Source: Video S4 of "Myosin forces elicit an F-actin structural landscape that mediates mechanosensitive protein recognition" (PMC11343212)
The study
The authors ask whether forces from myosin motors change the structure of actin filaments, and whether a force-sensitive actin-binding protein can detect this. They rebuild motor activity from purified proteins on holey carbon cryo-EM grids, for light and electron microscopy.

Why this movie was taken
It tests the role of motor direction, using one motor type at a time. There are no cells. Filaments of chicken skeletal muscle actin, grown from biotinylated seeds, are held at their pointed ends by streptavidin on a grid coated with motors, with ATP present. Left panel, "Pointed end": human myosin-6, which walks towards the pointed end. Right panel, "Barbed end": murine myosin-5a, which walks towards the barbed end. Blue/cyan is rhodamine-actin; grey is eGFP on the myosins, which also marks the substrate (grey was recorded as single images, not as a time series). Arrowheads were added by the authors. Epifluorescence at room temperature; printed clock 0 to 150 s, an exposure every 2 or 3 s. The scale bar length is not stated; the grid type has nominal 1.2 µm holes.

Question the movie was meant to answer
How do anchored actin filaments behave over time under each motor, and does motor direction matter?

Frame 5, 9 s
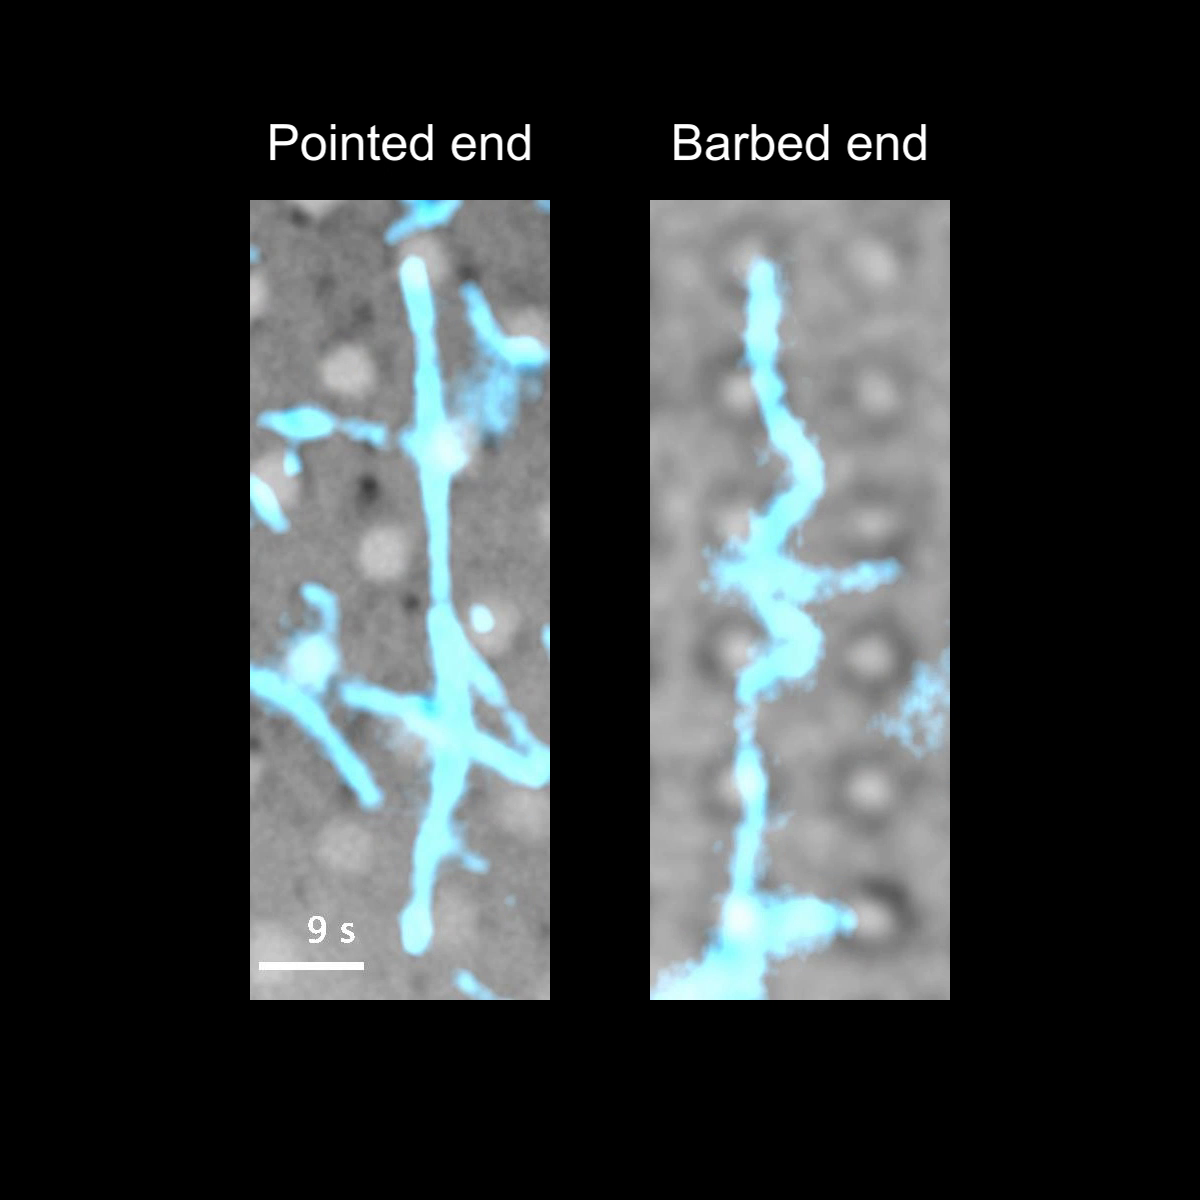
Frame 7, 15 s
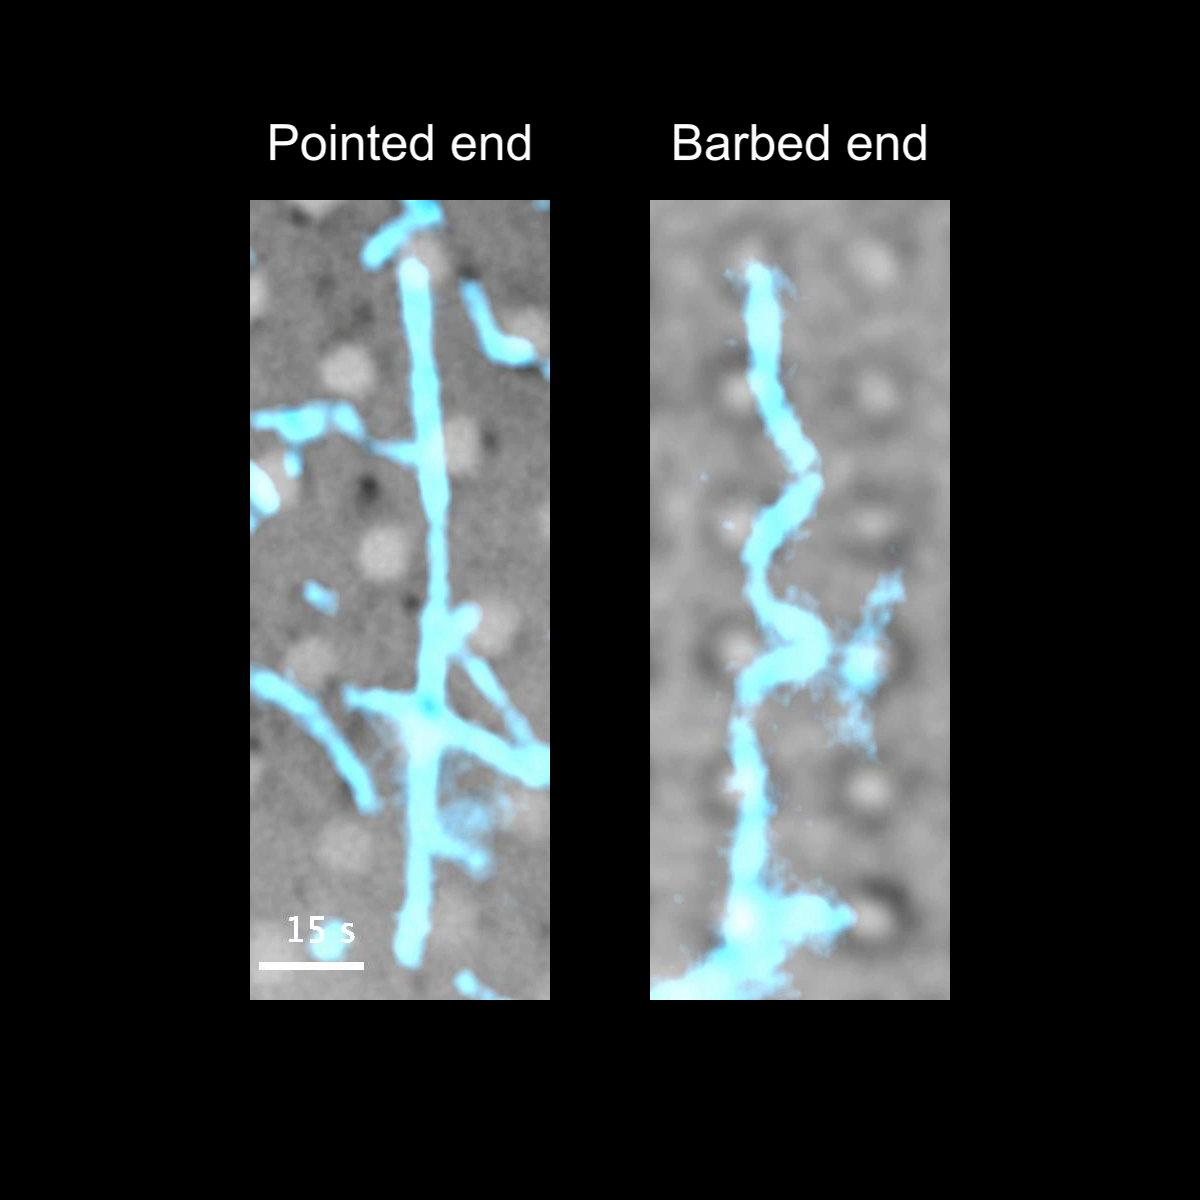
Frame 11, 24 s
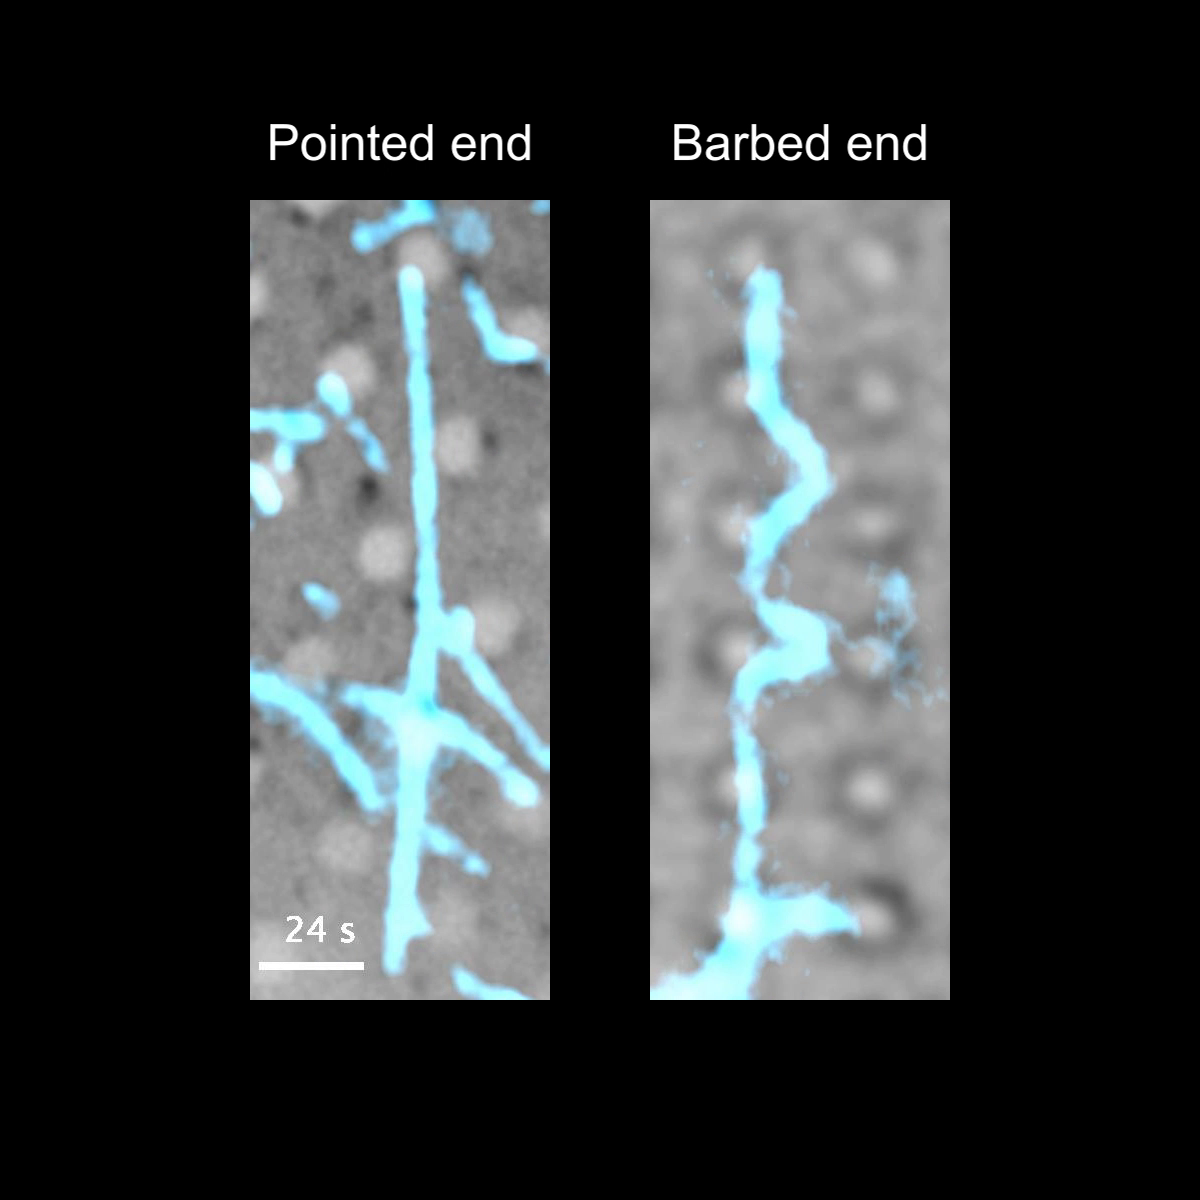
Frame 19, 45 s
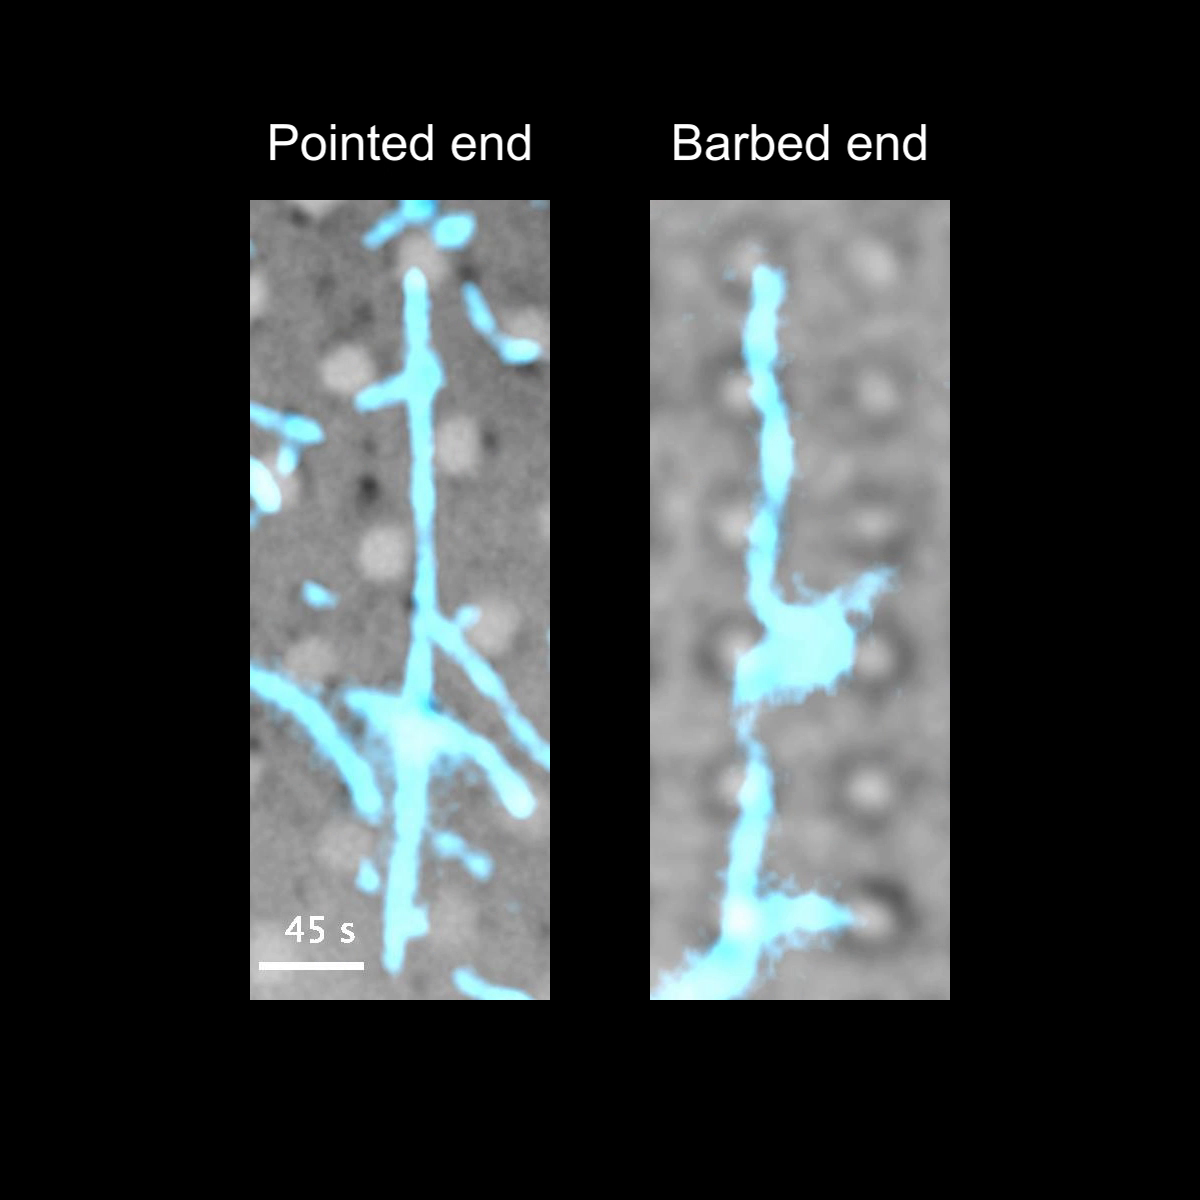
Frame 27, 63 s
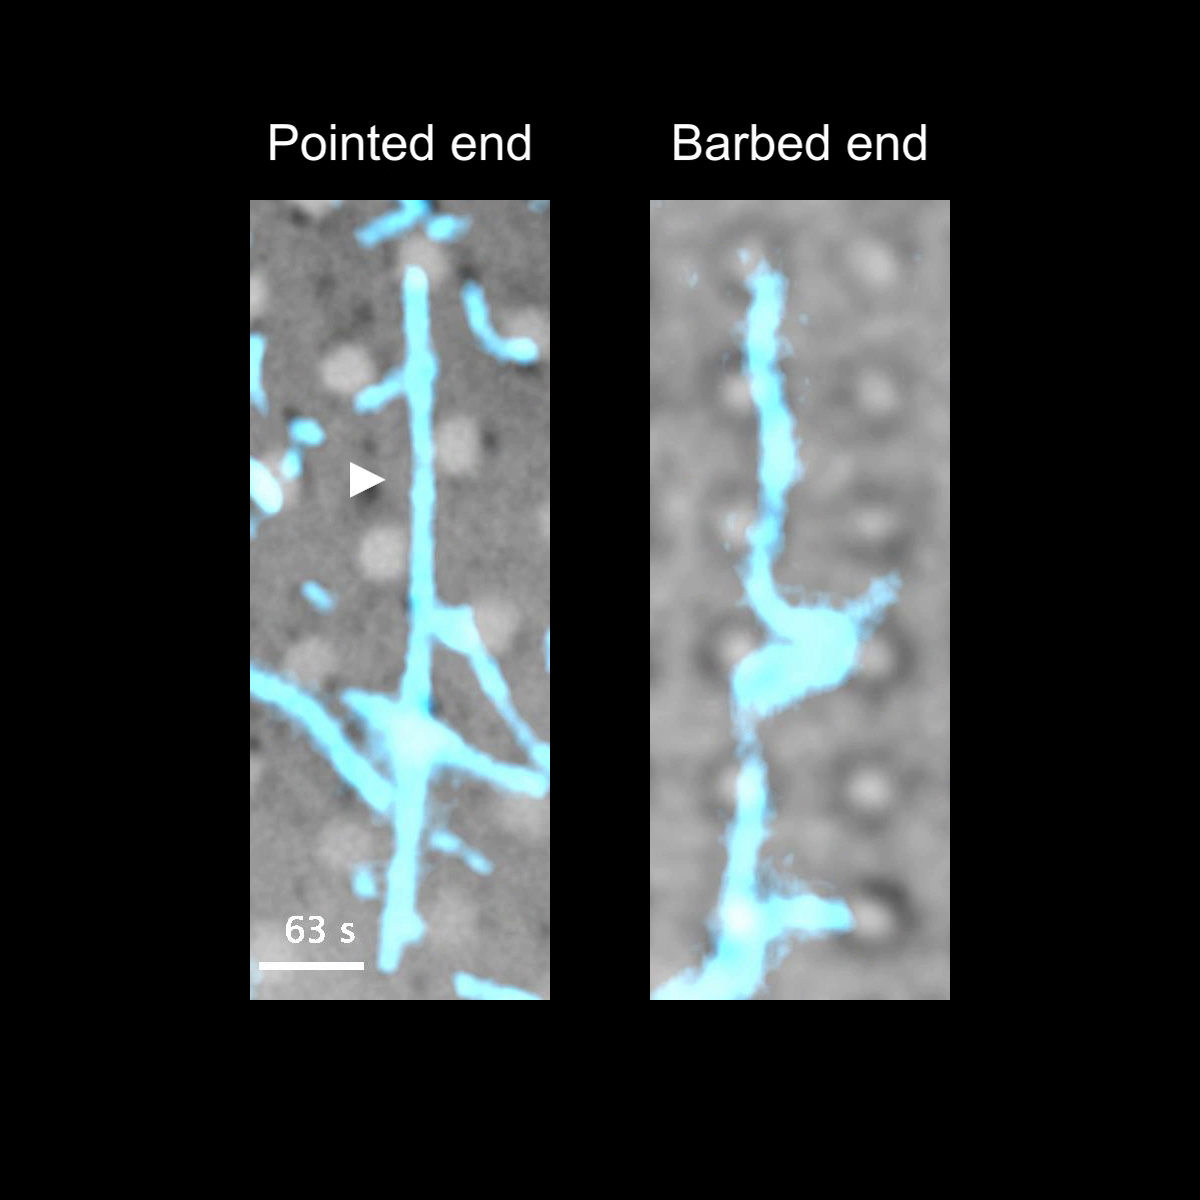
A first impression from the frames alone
Slack jumps from one buckle to its neighbour in a single exposure interval. Seen: two bends coexist until 42 s. By 45 s the upper bend is almost straight and the lower one has enlarged, while the upper end stays put. The upper bend does not re-form. Inference: motors at the neck acted as a clamp separating two loaded segments, and their release let buckles coarsen into one fold. Motors would then both load a filament and partition that load. A short filament joins the mass at the same time, so part of its enlargement is added signal.

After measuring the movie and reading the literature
Trapped actin slack slips between neighbouring buckles
In one anchored actin filament on a surface of myosin-5 motors, one bend straightened between two pictures 3 seconds apart and the bend beside it was larger by a similar length when next clearly seen, as if stored slack had slipped along the filament.

This is one event in one filament, and three tests it deserves cannot be run here: the motors at the contact are invisible, the display is saturated, and no other movie holds a comparable pair of buckles.

An anchored actin filament pushed against its anchor by myosin-5 should buckle, and the paper says it does. Here the slack was shared for a time between two bends with a narrow neck between them. The upper bend kept its place for 42 s, then straightened between two exposures 3 s apart and never re-formed. It lost about 27 px of contour, roughly half a micrometre. The lower fold is hidden by a visiting filament for the next frames; when it is clear again, 9 s after its last clear view, it is 34-41 px longer. The top end, neck and a side branch moved by only a few pixels. Among 13 steps between clean frames this is the only one pairing a large upper loss with a large lower gain.

Some measurements weaken the link. The fold also grew by 42 px early on with no upper loss, fed from below. The total rose by 8-17 px across the jump. Feeding had slowed before the jump and was about zero after it. Transfer plus a little feed matches the gain; feed alone would need twice the fastest average rate seen. I therefore hold slack transfer at 0.75.

Direction gives a hint to mechanism. Contour fed in towards the top at about 0.04 um/s, which suits myosin-5 pushing the pointed end against a top anchor. The slack went the other way at least four times faster, so relaxation of stored bending is more likely than gliding. Polarity is inferred from the assay design.

The motor-clamp idea is untested. The upper bend also had to leave the carbon beneath its own apex, so that contact may have let go first, and the visiting filament might have been the trigger, though its other contacts were not followed by a transfer. A snap cannot be told from a slide within 3 s.

The nearest known case is pinned microtubules that buckle, detach from kinesin and straighten; simulations show motors acting as a temporary second pin. What remains new is a single example of slack apparently passing between neighbouring buckles of an actin filament. It is modest, and worth checking in raw frames at faster rates with motors imaged.

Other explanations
(a) The upper bend came off a contact at its own apex, over carbon between hole rows, the neck being only a loose guide. For: the bend sat at one place for 42 s. With the ends fixed, straightening in the plane still needs sliding through the neck, so which contact let go first is unresolved. 0.35.
(b) The upper strand broke or was replaced by the joining filament. Against: unbroken strand with the same top, joiner separate in frame 22, length roughly conserved, post-sever upper piece 415-433 px, about the top-to-fold-tip distance. 0.05.
(c) Coincidence: upper slack went elsewhere while feed enlarged the fold. For: the fold grew by 42 px at 3-21 s with no upper loss; the gain is dated only to 9 s. Against: needs twice the fastest average feed, at a time when feed had slowed. 0.12.
(d) Slack left the focal plane. One plane cannot exclude it, but it does not predict the lower gain. 0.08 (overlaps with c).
(e) The short filament tugged or loosened a contact. It coincides with the jump, but was near or on the fold in frames 4-6, 23-24 and 30 without a transfer. 0.15 as trigger, compatible with the best explanation.
(f) Drift, splice or display artefact. Static branch and background, unique exposure, persistent change. Below 0.02.

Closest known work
Nearest: PMC9719553 (opened by passages): pinned microtubules on kinesin buckle, detach from motors when highly curved, straighten, and start again; breaks follow pinning. Same: straightening on detachment, later breakage. Differs: microtubules, and no neighbouring buckle receives the slack.
PMC12056559 (opened by passages): simulated pinned filaments, where motors near the pin transiently act as a second pin and then stochastically detach. Same: temporary motor clamp. Differs: simulation, clamp at the pinned end, reverses beating.
PMC4657045 (opened by passages): kinesin density sets microtubule buckling mode; substrate compression, no jump between buckles.
PMC3545444 (opened by passages): myosin filaments buckle and break membrane-bound actin; no exchange.
PMC13233326 (opened by passages): published source, not reporting this.
Left as new: one example of slack apparently passing between two neighbouring buckles of one actin filament.

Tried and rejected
Width along the strand as a material marker: before-after correlation -0.05 (arc length) and 0.24 (y), within-state 0.5-0.7, so no usable marker. Floating neck and unfiltered frames followed the stray filament (lower lengths near 300 px, tip at 234), so the neck was fixed and those frames dropped. Fold area gained about 2600 px, more than 28 px of strand would give, so overlay and blur dominate and area was not used. In the re-run with the stray filament masked, frame 7 (lower 250 px) and frame 17 (210 px) were still affected and were left out of the fits. My first wording, that continued feeding explains the excess lower gain, was withdrawn as a firm claim because feeding is near zero at 51-93 s.

